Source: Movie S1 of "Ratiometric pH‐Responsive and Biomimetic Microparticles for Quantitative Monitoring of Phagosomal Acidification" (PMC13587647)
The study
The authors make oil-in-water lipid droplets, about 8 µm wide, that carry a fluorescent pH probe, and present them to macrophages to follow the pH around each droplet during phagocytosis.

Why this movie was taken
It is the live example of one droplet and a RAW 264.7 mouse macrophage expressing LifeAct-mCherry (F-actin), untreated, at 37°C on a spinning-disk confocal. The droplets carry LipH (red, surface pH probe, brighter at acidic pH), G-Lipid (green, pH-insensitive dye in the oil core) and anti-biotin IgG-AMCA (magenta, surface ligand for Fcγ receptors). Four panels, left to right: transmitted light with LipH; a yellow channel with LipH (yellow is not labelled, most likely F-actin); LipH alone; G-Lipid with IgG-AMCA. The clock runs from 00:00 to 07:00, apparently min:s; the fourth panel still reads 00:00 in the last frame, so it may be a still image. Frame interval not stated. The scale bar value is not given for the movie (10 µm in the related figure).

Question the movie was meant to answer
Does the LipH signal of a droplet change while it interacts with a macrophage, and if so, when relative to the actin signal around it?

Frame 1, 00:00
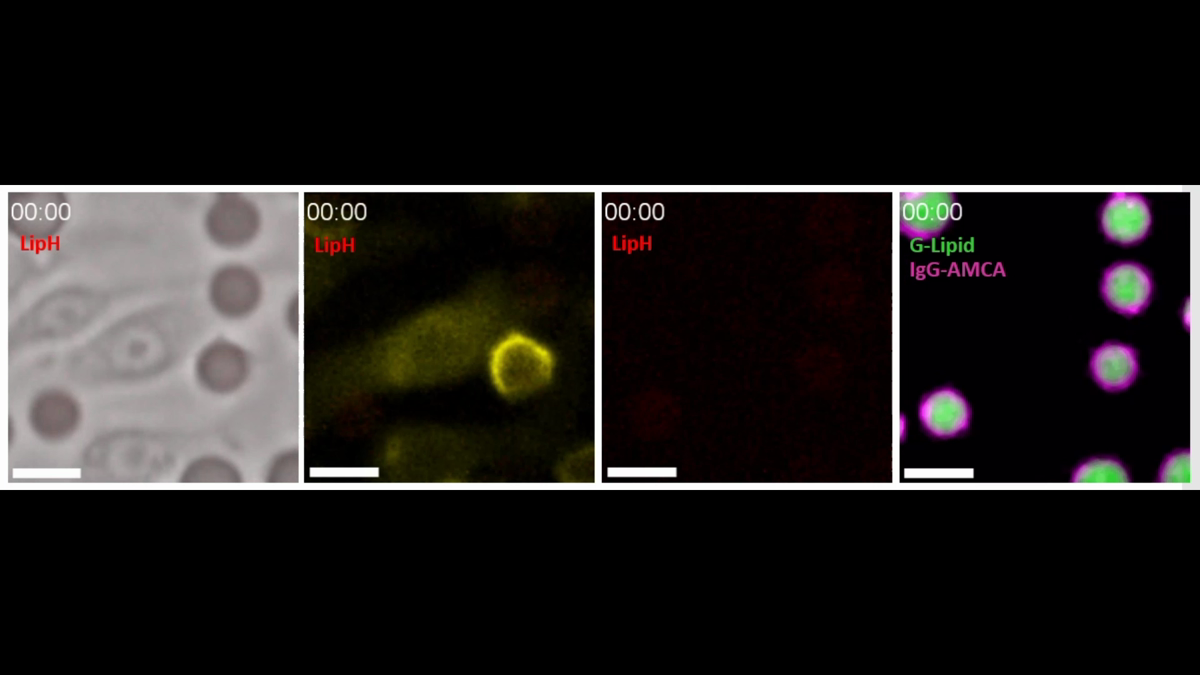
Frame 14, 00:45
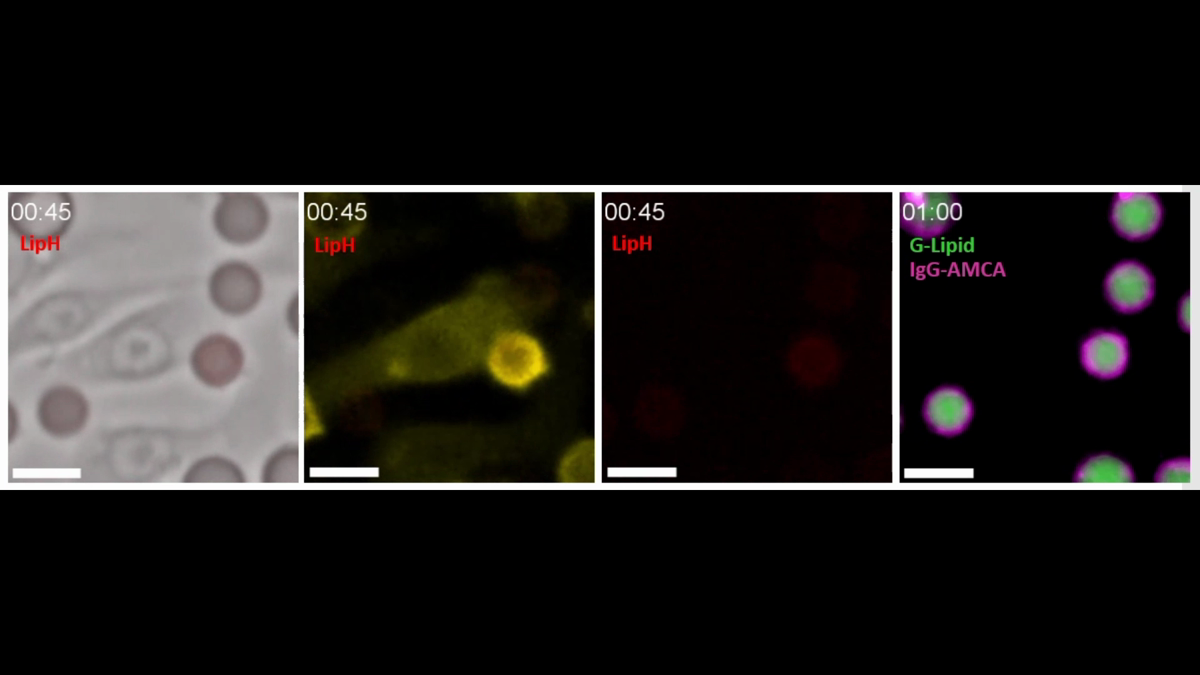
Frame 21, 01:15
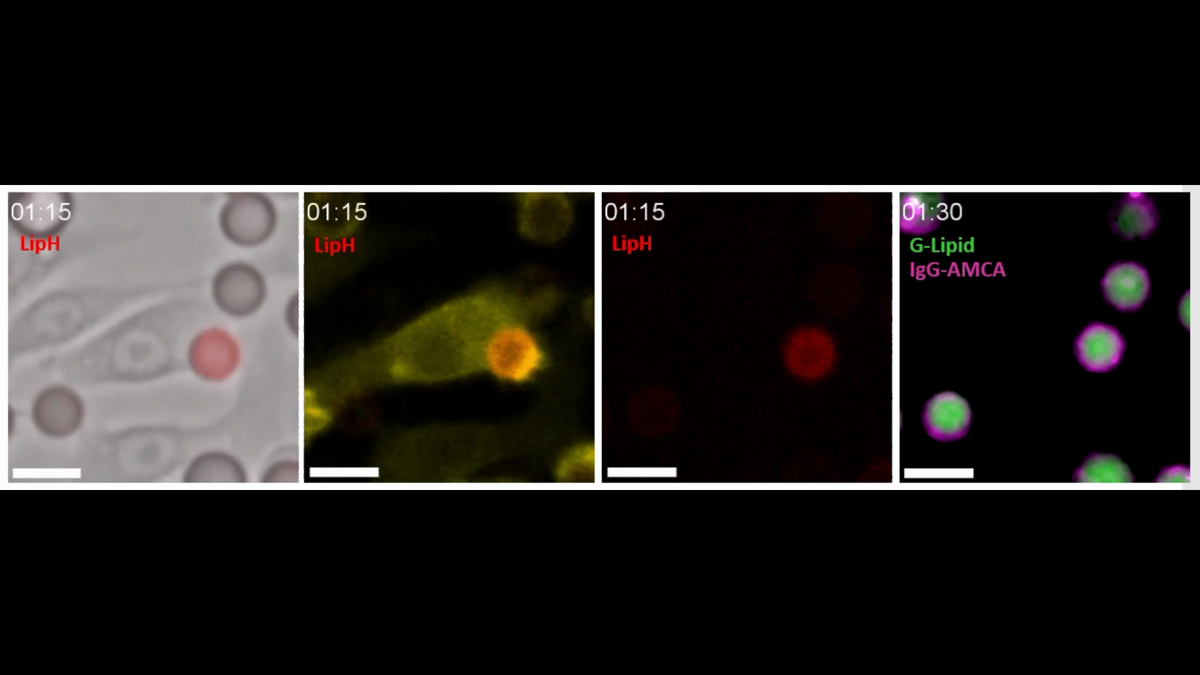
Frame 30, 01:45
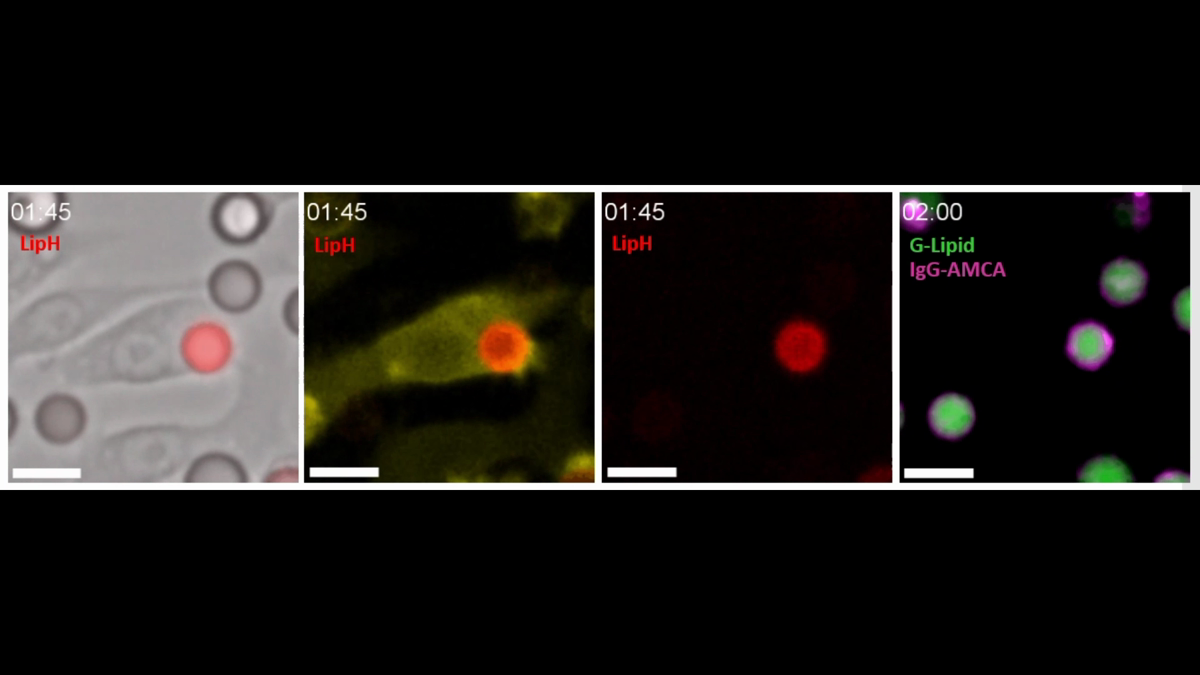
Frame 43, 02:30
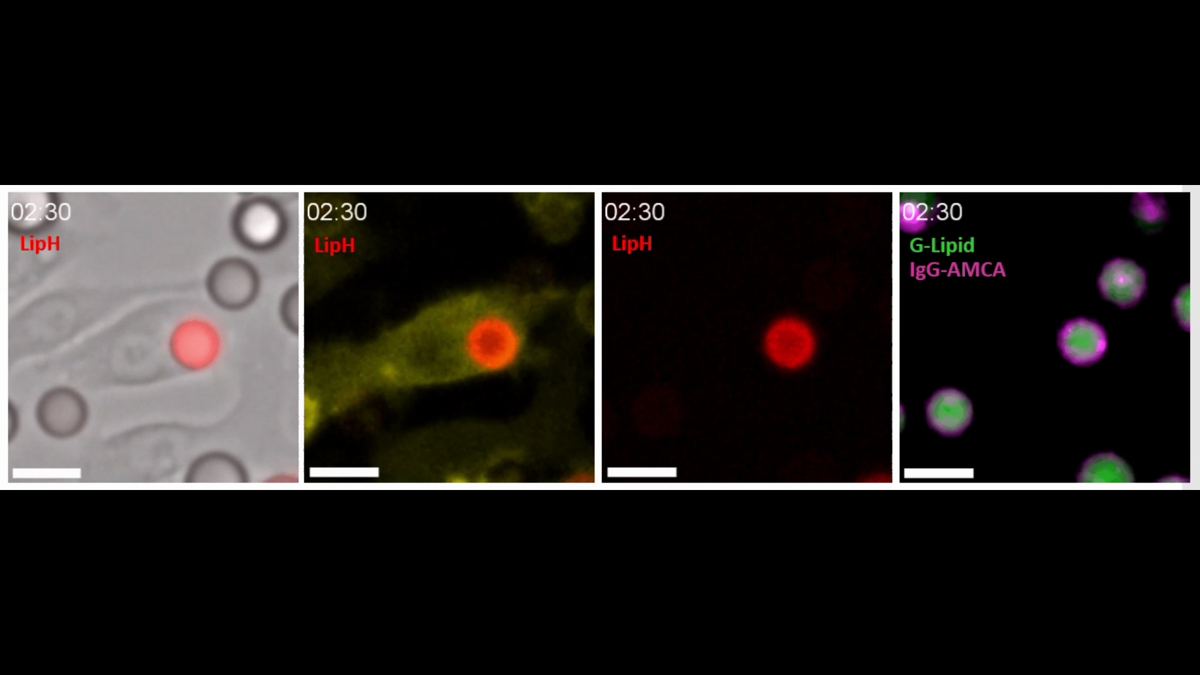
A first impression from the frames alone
The droplet surface acidifies while the actin cup is still dense, in two separate engulfments. Seen: LipH first rises at 00:30–00:45, when F-actin (probable identity of the unlabelled channel) covers the droplet and is brightest on the outer side. It rises most steeply from about 01:00 to 01:45, with an outer actin crescent still present. The edge droplet repeats the order: bright actin cap, then LipH from 01:15 under the cap, then actin loss. G-Lipid does not rise in parallel. Established: phagosome acidification is usually described as following sealing and actin removal. Inference: protons accumulate in a space that is sealed, or nearly sealed, before the coat has gone, so actin clearance is not a precondition. A tight cup that limits diffusion could even acidify before scission.

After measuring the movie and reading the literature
Droplet acidification starts before its actin coat clears
In one complete and one cropped engulfment, the acid-sensing dye on a swallowed droplet begins to brighten before the actin shell has gone, though in the complete one most of the brightening comes while the shell is being dismantled, and a third actin-ringed droplet never brightened.

What the movie cannot test comes first: it has no marker of sealing, no frozen-actin condition and no 3D view, and the other two movies lack actin. The claim rests on one complete and one cropped engulfment, out of three droplets seen with an actin shell.

A macrophage swallows an IgG-coated oil droplet inside a shell of actin. Around the central droplet the rim has a gap at 0 s, is closed at 15 s, and actin peaks at 30 s. LipH is flat until 15 s, then 27, 37, 49, 89, 126 and 152 from 30 to 105 s. A free droplet stays at 18.1, SD 1.5, so even the first step is six SD above it; G-lipid does not rise. Bright actin at 0 s carries no extra LipH, so dye leak does not explain the rise. The first 30 s step alone is less secure, since it coincides with the actin jump.

The measurements also cut against the reader's wording. Half the actin excess is lost by 61 s, before LipH reaches half its rise at 81 s. The two largest LipH steps fall between 60 and 90 s, as actin drops from 51% to 15%. Onset is under dense actin; the bulk of acidification accompanies coat removal. Actin leaves the cell-body side first, so acid vesicles may fuse there. The movie shows that complete clearance had not happened at onset, not that clearance is unnecessary.

The edge droplet has the same order but is cropped. A third droplet, at the top, carries a dimmer actin ring for about two minutes and never brightens. Whether it was enclosed is unknown, but an actin ring in view is not enough.

LipH is even around the central droplet (sector spread 0.09-0.15 from 45 s). The same test gives 0.43-0.58 on a patchy droplet and 0.67-0.95 with a simulated 60-degree opening. A wide opening is unlikely; a narrow one is untested. Acid before scission keeps 7%. Precedent points both ways: unsealed phagosomes on Candida hyphae are not acidic, while surface-connected compartments on aggregated LDL are.

The authors already state that LipH rises immediately after cup closure, in seven droplets, with bafilomycin as control. I found no timing of coat loss in their text; figure images could not be opened. Others report a neutral standby after internalisation and V-ATPase vesicles gathering after coat loss in Dictyostelium. What is left is a modest timing detail.

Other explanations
1. Local actin clearance first, acid vesicles fusing at the cleared side (about 50%; a mechanism compatible with the best reading). For: the cell-body side clears first and the steepest LipH steps come then. Against: the small 30-45 s rise is at maximal to two-thirds actin.

2. Acidification in a tight cup before scission (about 7%). For: sealing was not measured; macrophage contact compartments on aggregated LDL keep a pH gradient while surface-connected. Against: LipH is even, with no sign of a wide opening; the top droplet had an actin ring and no rise; actin-cuffed unsealed phagosomes on Candida hyphae did not concentrate an acidotropic dye.

3. Artefact: mCherry leak, focus or scaling (about 10% for the first 30 s step alone, under 3% for the whole rise). For: LipH and actin first jump together at 30 s; the transmitted-light image shifts through the movie; background in the LipH panel also drops from about 7 to 5 at that time. Against: no LipH excess on the bright actin rim at 0 s (12.7 against 18.4), LipH climbs as actin falls, controls flat.

4. Brightening not caused by pH (about 5%). For: weak brief flashes in bafilomycin (smoothed 46 against about 24-33 nearby), and the paper mentions flickering. Against: no sustained rise there. The S3 droplets look mostly attached rather than clearly engulfed, which weakens that control.

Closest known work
Nearest: PMC13587647 (source, text opened): same movie, LipH rise timed to cup closure in seven droplets. Left as new: the timing of coat loss against the LipH rise, in 1 complete and 1 cropped event.

PMC9512794 (opened, passages): RAW 264.7, actin-GFP peak as internalisation time, neutral standby then fast acidification; here onset is at or within a frame of the actin peak.

PMC2796722 (opened, passages): Dictyostelium, V-ATPase vesicles gather after the actin coat has disappeared; opposite strict order, different cell and marker.

PMC7744523 (opened, passages): HL60-derived cells, loss of phagosomal F-actin needed for lysosome fusion; about fusion over a longer time, not first acid onset.

PMC5897098 (opened, passages): actin-cuffed unsealed phagosomes do not concentrate an acid dye.

PMC4813320 (opened, passages): surface-connected, actin-built compartments on aggregated LDL do acidify and keep the gradient after actin is depolymerised; acid in an unsevered space is thus known in another setting.

PMC2699028 (opened, passages): separates internalisation from acidification in epithelial cells; the passages read give no actin-coat timing.

PMC13649258 (abstract only): DNase activity in the cup before closure, not pH.

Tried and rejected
MCherry leak as source of the whole rise: rejected. G-lipid or general brightening: rejected. LipH gradient as a sign of a wide opening: not found, with positive controls. Fourth panel as a still: rejected, it updates slightly out of step and wraps at the end. Third actin-ringed droplet as a repeat: failed, no LipH rise. Left-edge readout: unusable, the scale bar saturates it. Early bafilomycin blob detection mostly caught background and was replaced. Half-bright droplets in Movie S2 remain unexplained. The pH conversion in a check was not used, because display scaling is unknown.

